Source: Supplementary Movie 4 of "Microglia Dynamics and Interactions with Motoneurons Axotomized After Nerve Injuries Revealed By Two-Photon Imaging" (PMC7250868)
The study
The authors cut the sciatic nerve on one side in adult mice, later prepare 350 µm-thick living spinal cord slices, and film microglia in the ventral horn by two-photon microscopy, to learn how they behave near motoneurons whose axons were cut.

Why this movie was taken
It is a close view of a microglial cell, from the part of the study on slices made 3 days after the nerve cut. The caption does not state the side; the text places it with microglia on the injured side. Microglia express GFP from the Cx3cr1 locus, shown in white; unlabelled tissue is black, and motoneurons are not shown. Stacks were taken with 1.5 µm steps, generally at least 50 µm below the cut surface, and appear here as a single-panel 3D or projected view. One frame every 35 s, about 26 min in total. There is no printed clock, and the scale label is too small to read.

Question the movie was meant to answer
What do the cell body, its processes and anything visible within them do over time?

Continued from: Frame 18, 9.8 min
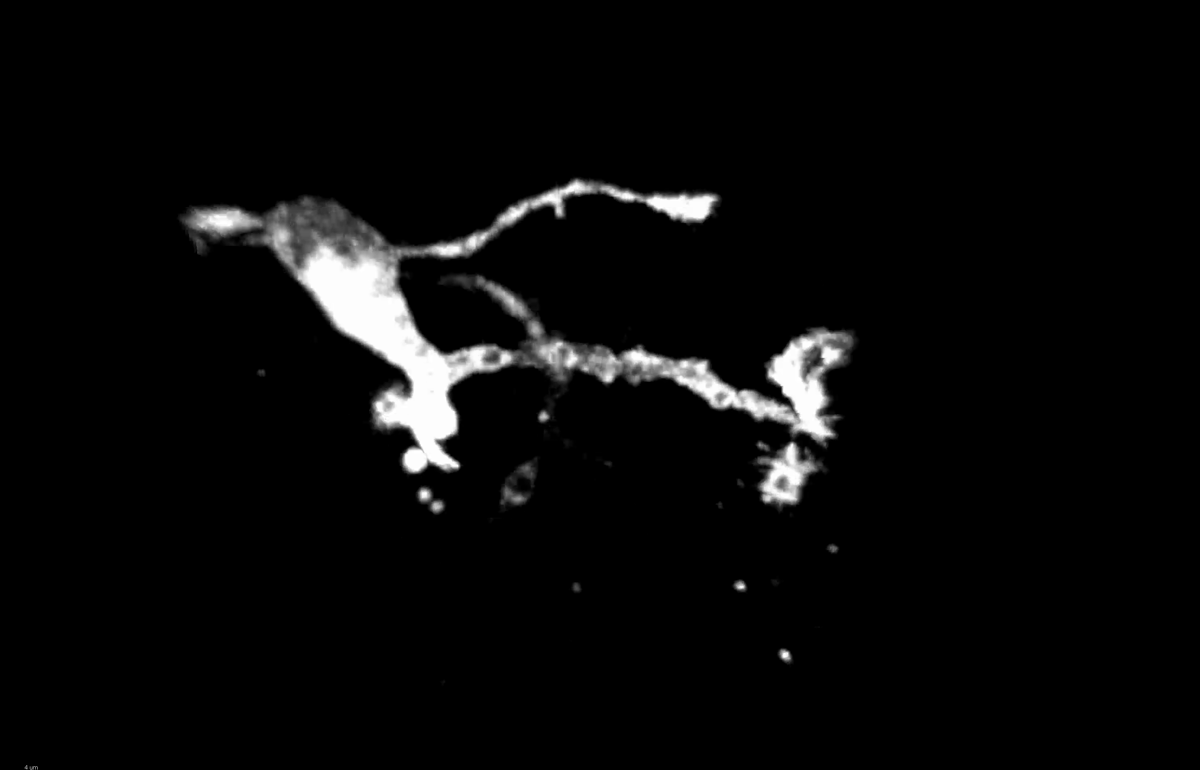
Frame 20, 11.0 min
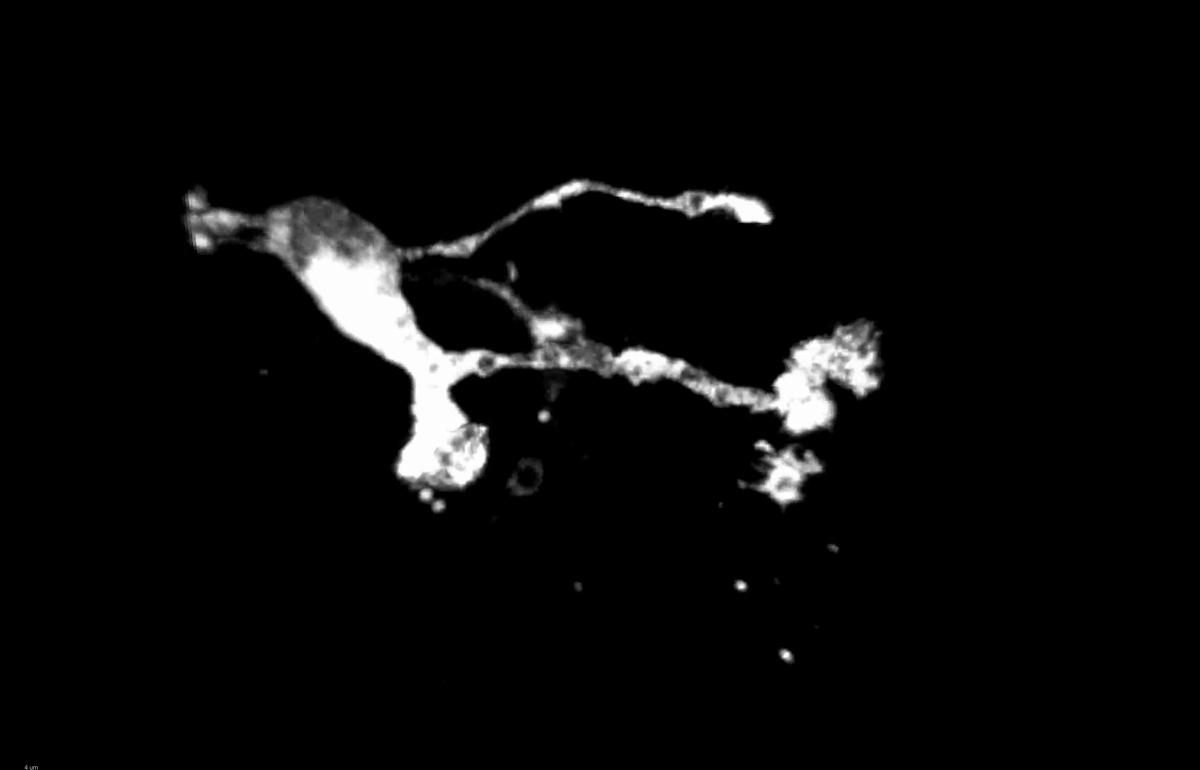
The microglial cell spreads both active endings again, but now out of step, which further weakens the case for a shared trigger. The beaded process's cup opens by 10.4 min into a broad, granular sheet, showing its hollow was another fold. By 11.0 min that sheet has narrowed while cytoplasm piles up at its base, just as the trunk's lengthened finger gives way to a rounded, pocketed sheet. That sheet covers the large sphere but leaves both small bodies outside; earlier overlaps make uptake doubtful. The trunk's cored side lobe had already gone by 10.4 min.

The upper process advances quickly, then stalls. A GFP-free core appears behind its tip, perhaps a new vacuole or a fold.

Along the dim arc, GFP gathers into a knob that enlarges beside the beaded process as the arc thins. This suggests outward flow and argues against simple drainage toward the body, my earlier reading. The lower vacuole's rim keeps fading. Within the beaded shaft, the first vacuole creeps step by step toward the soma, nearing the arc's crossing, while the outer vacuole, the innermost one and the ringed ending's core hold position. A movement confined to one vacuole favours transport over shortening of the whole shaft.

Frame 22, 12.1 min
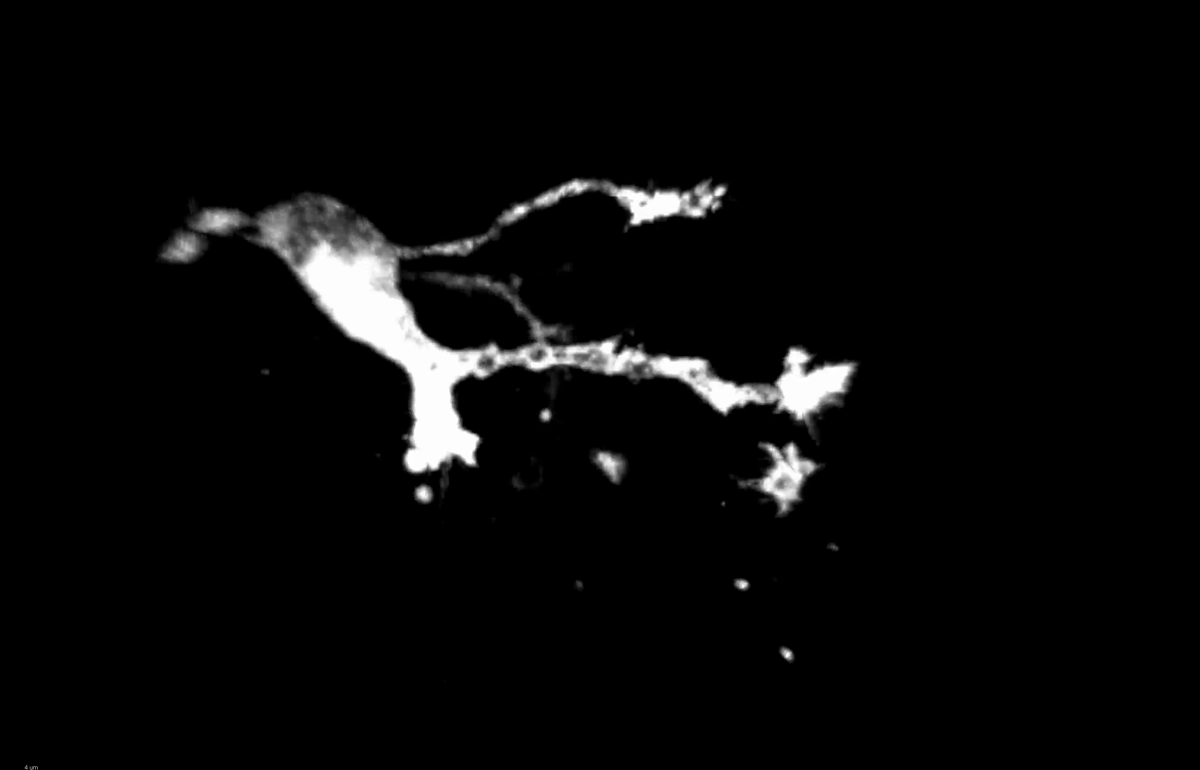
The microglial cell collapses its sheets and moves cytoplasm outward along two routes. By 11.6 min the beaded process's sheet has contracted into a compact mass with one arm, which then pushes out a pointed fan with fine filopodia. The shaft's thickening travels toward this ending, supporting flow into it. As the arc's knob empties, a swelling appears midway along the arc and is gone by 12.1 min, while a new lower ending brightens. This probably reflects pulses feeding the lower branch behind the beaded process. The lower vacuole's rim nearly vanishes.

The trunk narrows to a column with a side lobe, the large sphere at its edge. Both small bodies survive until 11.6 min, but at 12.1 min one larger body replaces them, with about as much GFP as the two together. They have probably merged or come to overlap rather than one being taken up; a thin thread from the trunk lies beside them at that moment and may have pushed them together.

The upper process withdraws into a frilled swelling. A GFP-free pocket remains near its tip, where the earlier core lay, so a vacuole is still possible. In the beaded shaft the first vacuole reaches the arc's crossing by 11.6 min and pauses there, while the innermost one and the ringed ending's core persist in place.

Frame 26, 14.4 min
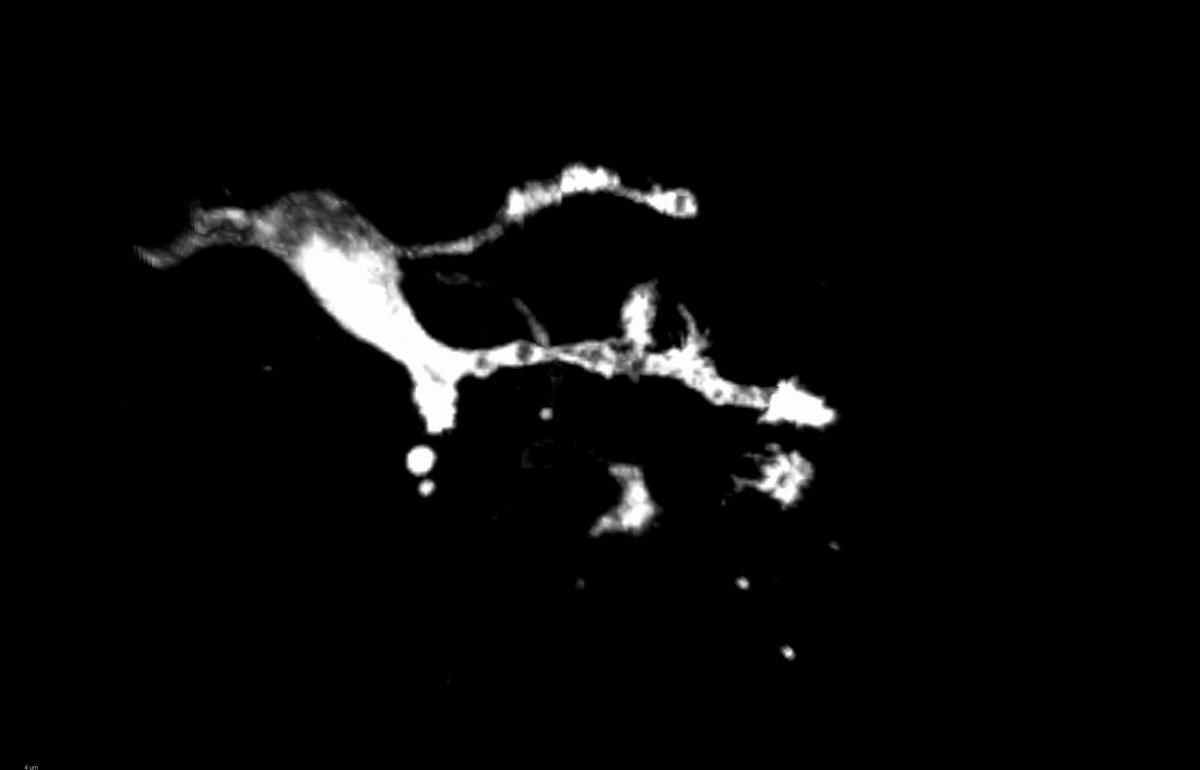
The microglial cell shifts its protrusive activity from the beaded process's tip to its shaft. A flap at 12.7 min becomes a club and then a long finger by 14.4 min, while a second lobe swells farther out by 13.9 min and collapses into a spiky tuft. The terminal fan meanwhile compacts. Cytoplasm flowing along the shaft probably supplies these new sites of actin assembly. Underneath them, the first vacuole resumes its inward movement after a pause of about 1.5 min, passing the arc's crossing, while the innermost and outer vacuoles barely move.

The trunk frays into a finger, then retracts to a stub. This leaves the large sphere untouched and the single small body in place and still as bright as the former pair, which favours merger over uptake.

In the upper process, a swelling appears midway and shifts outward as the terminal swelling shrinks. A GFP-free core at its tip lasts for two frames, close to where the core lay at 11.0 min, so a lasting vacuole is plausible.

The arc dims as the new lower ending expands, supporting outward supply. The lower vacuole's rim briefly returns at 13.3 min, suggesting that the compartment persisted despite fading. At the opposite pole, the processes lengthen into a thin tail.

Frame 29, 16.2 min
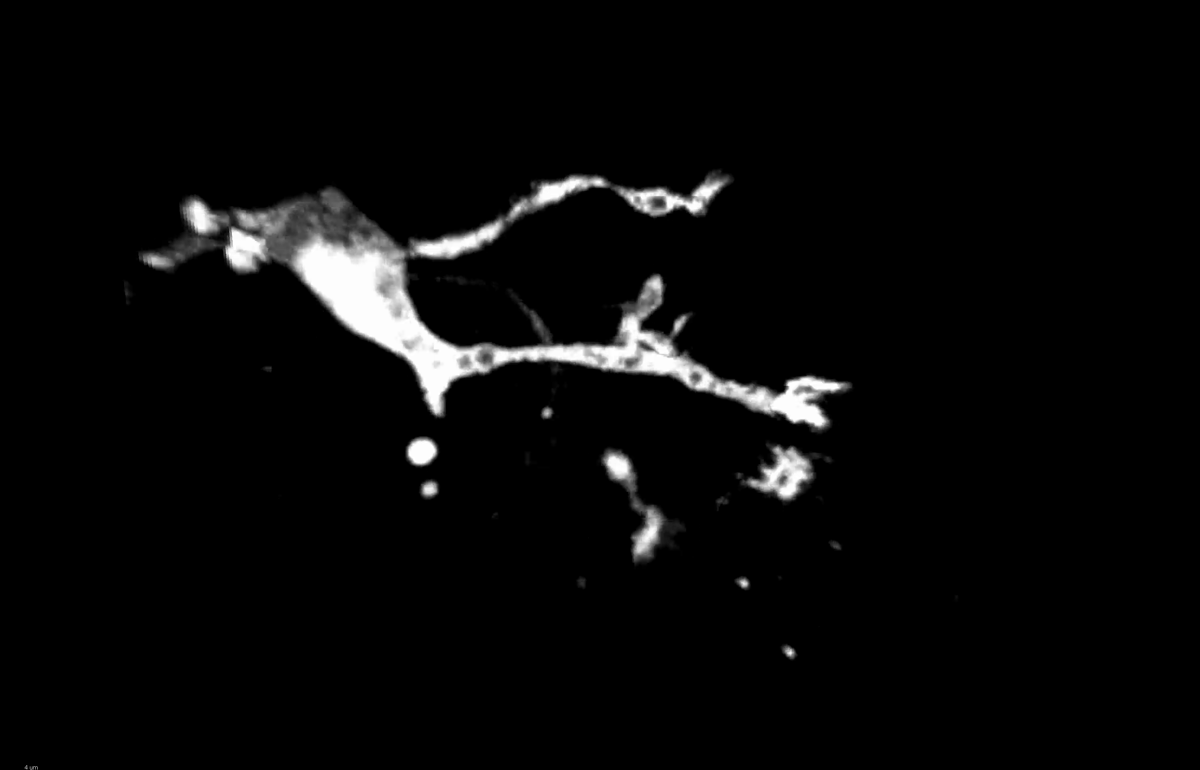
The microglial cell now carries all the main vacuoles of the beaded shaft toward the soma, extending to the others the movement that the first vacuole had begun. The two inner vacuoles and the outer one all shift inward step by step, the second inner one closing on the first, while the crossing arc and the small body below stay put. Dynein-driven transport along microtubules is likely, but shortening of the shaft could contribute. The upper process's core persists in every frame, confirming a lasting vacuole; it too drifts inward as a fresh tip grows beyond it. GFP-poor patches deepen in the body near the trunk before any shaft vacuole has arrived, so they are not this cargo; they could be older vacuoles or thinner cytoplasm.

Protrusion continues independently. The beaded process's ending sends a lobe across to the ringed ending at 15.6 min, then withdraws into two prongs by 16.2 min, leaving that ending and its core in place. The trunk tapers away from both round bodies, the lower ending stretches into a dumbbell, and the opposite pole gathers cytoplasm into bright knobs.

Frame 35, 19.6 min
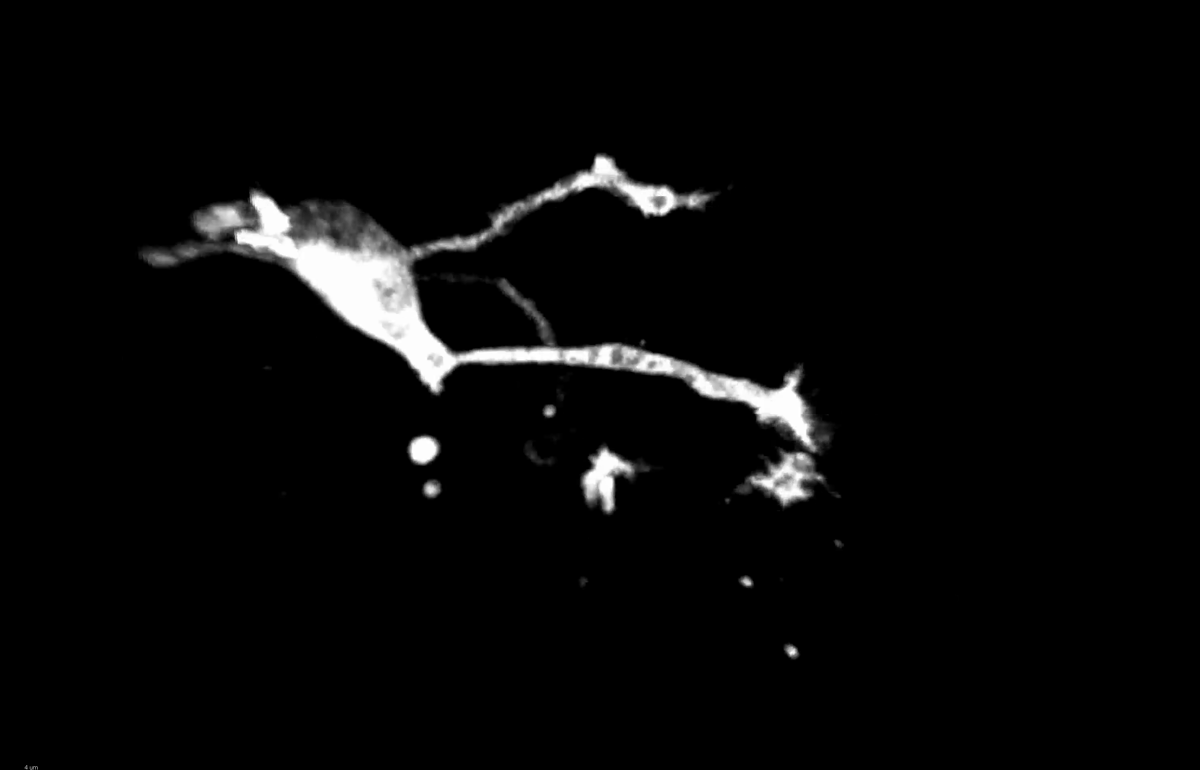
The microglial cell delivers cargo from the beaded process to its soma, where the vacuoles vanish from view. The inner vacuole fades as it reaches the trunk's base by 17.9 min; the next arrives there still distinct at 18.5 min and is gone one interval later, leaving that stretch of shaft clear. A faint pocket in the trunk's neck at 19.6 min may be its remnant, but the GFP-poor patches in the body were there before either arrived. Thick, bright cytoplasm could mask the vacuoles, or they may have fused with other compartments; the movie cannot say which.

The outer vacuole creeps inward until about 17.9 min, then moves nearly its own width per interval toward the crossing arc. Because the process's ending holds its place, shaft shortening cannot explain this; dynein on microtubules is the likely driver. In other work, zebrafish microglia carry phagosomes from branch tips to the cell body [PMC9674339], and in macrophages dynein plays a larger part for large phagosomes, which move persistently inward [PMC5719076]. The upper process's vacuole barely moves, so transport is selective.

The shaft's side protrusions retract by 17.9 min, while its ending opens a mottled sheet, compacts, then reaches toward the ringed ending. The upper tip swells into a frilled mass and collapses to a thread. The lower dumbbell withdraws its outer lobe and forks, while a faint ring returns nearby, suggesting the lower vacuole persists. The trunk's stub shortens further from the round bodies.

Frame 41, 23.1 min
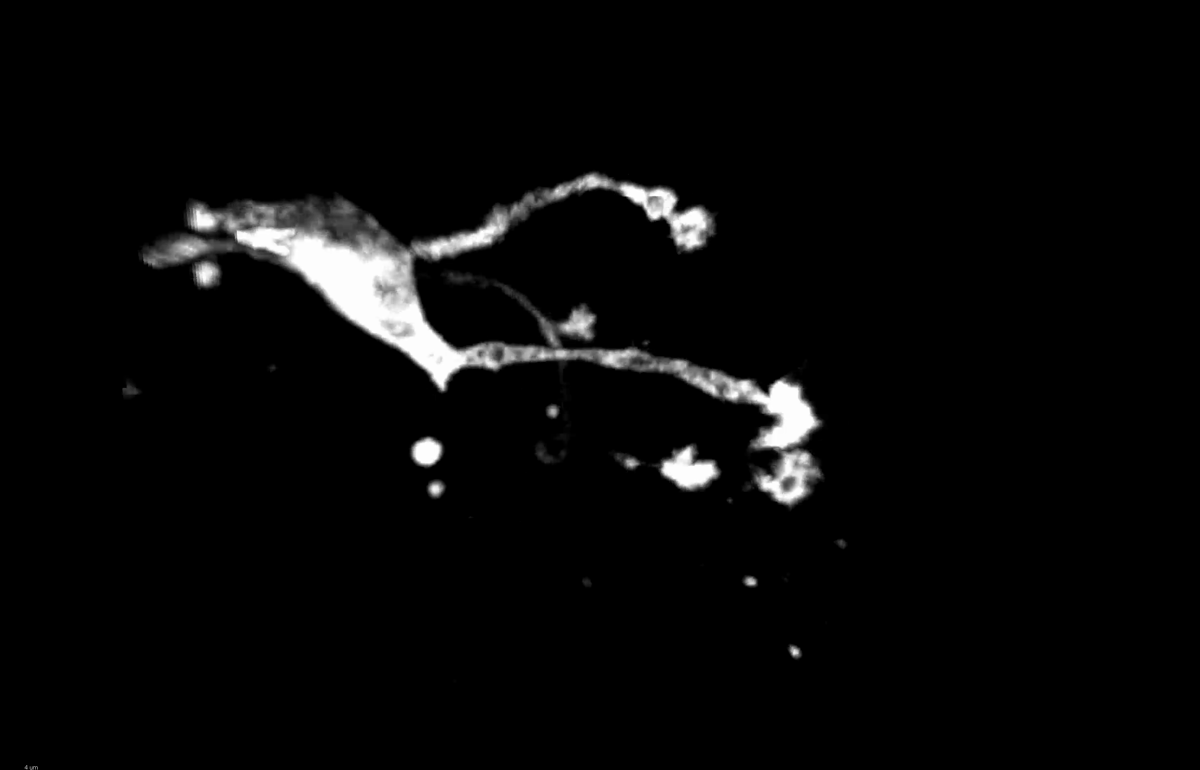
The microglial cell brings its third vacuole nearly home, so transport toward the soma looks like a sustained program. The outer vacuole moves inward in every frame, passes the crossing arc around 21.4 min and slows near the trunk at 23.1 min. The shaft's end holds its place, which again favours dynein over shortening. The faint pocket in the trunk's neck lingers until 22.5 min and has nearly faded by 23.1 min, while the body's GFP-poor patches persist, so the delivered vacuoles cannot be followed any further. The upper process's vacuole still lags, as a new frilled lobe buds beyond it.

Cytoplasm meanwhile flows outward along the arc. The arc thickens until 21.4 min, then thins as a tufted side branch sprouts near the crossing. A faint thread continues from there to the lower vacuole's ring, strengthening the view that the arc supplies the lower branch. The lower ending transfers its cytoplasm to an outer lobe, leaving a thread and bead behind.

The beaded process's ending fans, forks and compacts beside the ringed ending, whose core persists. The trunk's stub ignores both round bodies, while the opposite pole retracts a bright knob and forms rounded bulbs.

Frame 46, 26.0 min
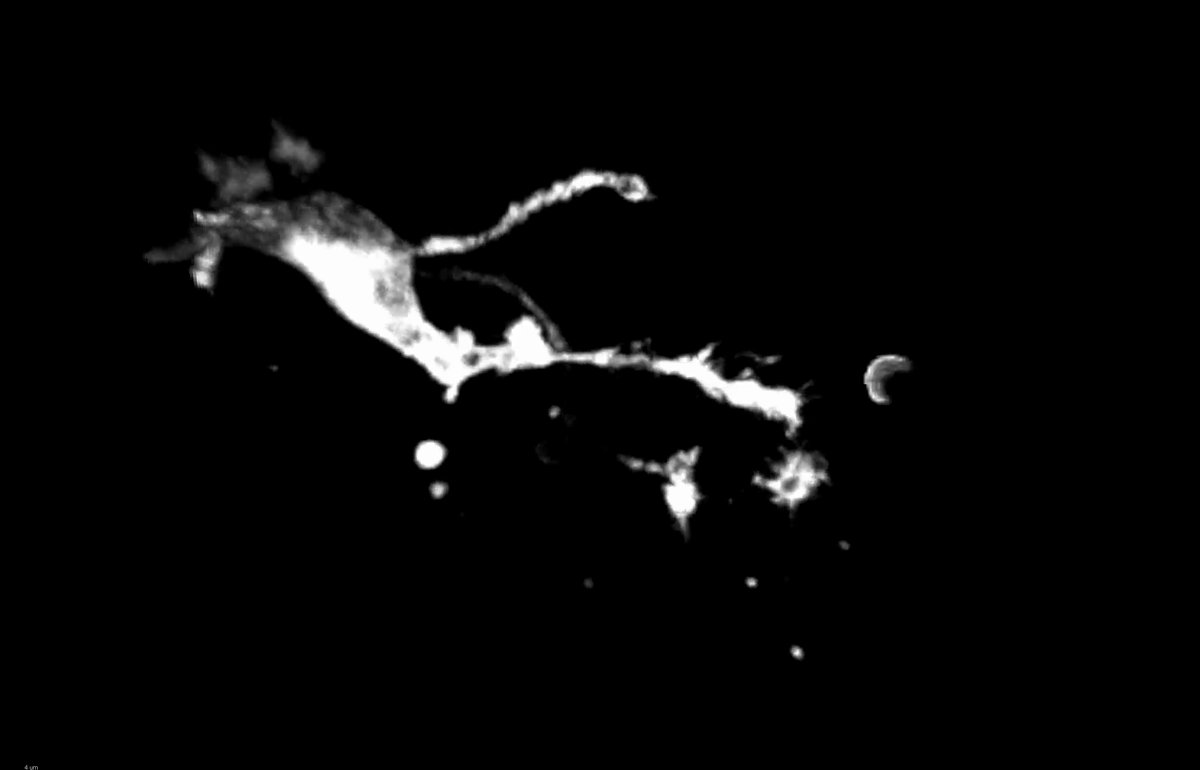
The microglial cell turns its smooth transport shaft back into a probing surface as its cargo slows. The beaded process's ending spikes outward, then draws into an elongated mass, while filopodia spread along the shaft from 24.8 min and two lobes bulge near the trunk by 26.0 min. Actin assembly has probably resumed along its length. The outer vacuole moves inward in ever smaller steps and stops short of the body, so its delivery is not seen.

A GFP-positive crescent appears at 26.0 min beyond this ending, where an arm pointed at 24.8 min. It may be a phagocytic cup on an unresolved thread, or another cell's process.

The upper process loses its terminal lobe, and its vacuole shifts inward with the shortening tip, so retraction can explain that movement. The arc's tuft collapses as the lower thread brightens, again supporting outward flow; the lower ring then fades. The opposite pole sends out dim new sheets.

The ringed ending keeps its core. The body stays anchored, and the large sphere and remaining small body end uncleared.

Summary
This microglial cell keeps its body anchored while its endings constantly rebuild and its vacuoles begin moving at different times, most of them toward the soma. GFP fills the cytosol, so GFP-free cores mark probable vacuoles or phagosomes. From 0 to about 12 min, the trunk's end and the beaded process's ending alternate between broad sheets (5.2, 8.7 min) and compact masses, hooks or fingers, often within one 35-s interval. Branched actin probably drives the spreading and actomyosin the collapse. Most cup-like shapes reopen, so they behaved as ruffles. Cytoplasm shifts along the beaded shaft and the dim arc, and by 14.4 min protrusion has moved onto the shaft itself.

The lower vacuole is drawn in with its retracting branch during the first 13 min. In the beaded shaft, the first vacuole starts inward at about 7.5–8 min, pauses near 12 min and resumes. The outer one creeps outward for about 8 min, waits, then turns inward after about 14.4 min. Two vacuoles reach the trunk's base and are lost from view by 19.1 min; the outer one follows, stopping just short of the body by 26.0 min. The trunk meanwhile withdraws to a small stub, leaving the large sphere and one small body outside. The upper process shortens overall.

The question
The movie answers this partly. The cell body stays in place and changes only modestly (0.0, 26.0 min), while the processes extend, retract and change shape throughout (5.2, 9.8, 14.4 min). The contents answer is clear for movement: shaft vacuoles start toward the soma one by one from about 8 min and together after 14.4 min, then disappear on entering the body, while the ringed ending's core stays put. Because the process's ending holds position while vacuoles cross the shaft, dynein-driven transport is likely, but motors are not shown. Disappearance could mean masking by bright cytoplasm or fusion with other compartments. Cargo identity, uptake and digestion remain unanswered. Some connections lie beyond what the projection resolves, and the movie cannot link any behaviour to motoneurons or injury; ringed endings also appear in the study's control microglia.

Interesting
1. Vacuoles in one shaft start inward at different times: the first at about 8 min, the outer only after 14 min, following an outward creep. This suggests that each vacuole, perhaps through its own maturation and dynein recruitment, helps set its departure, although the shaft may also change. I am fairly confident of the movement, much less of the cause. Labelling Rab7, lysosomes and microtubules, with dynein inhibition, would test it.

2. Two distant endings spread and collapse together at 5.2–5.8 and 8.7–9.2 min, but one opens alone at 2.9 min and they are out of step by 9.8–11.0 min. A shared purine or calcium signal is possible, but with so few cycles chance is plausible. Faster imaging with a calcium sensor, plus P2Y12 blockade, would help.

3. The large sphere is present from the first frame, survives repeated contact and is never visibly engulfed. Two small bodies become one at 12.1 min, with about their combined GFP signal, so they probably merged or overlapped. The sphere could be a GFP-positive fragment that lacks "eat-me" signals. I am sure of its persistence, not its origin. Annexin V or MFG-E8 labelling and photobleaching, to test continuity with the cell, would help.

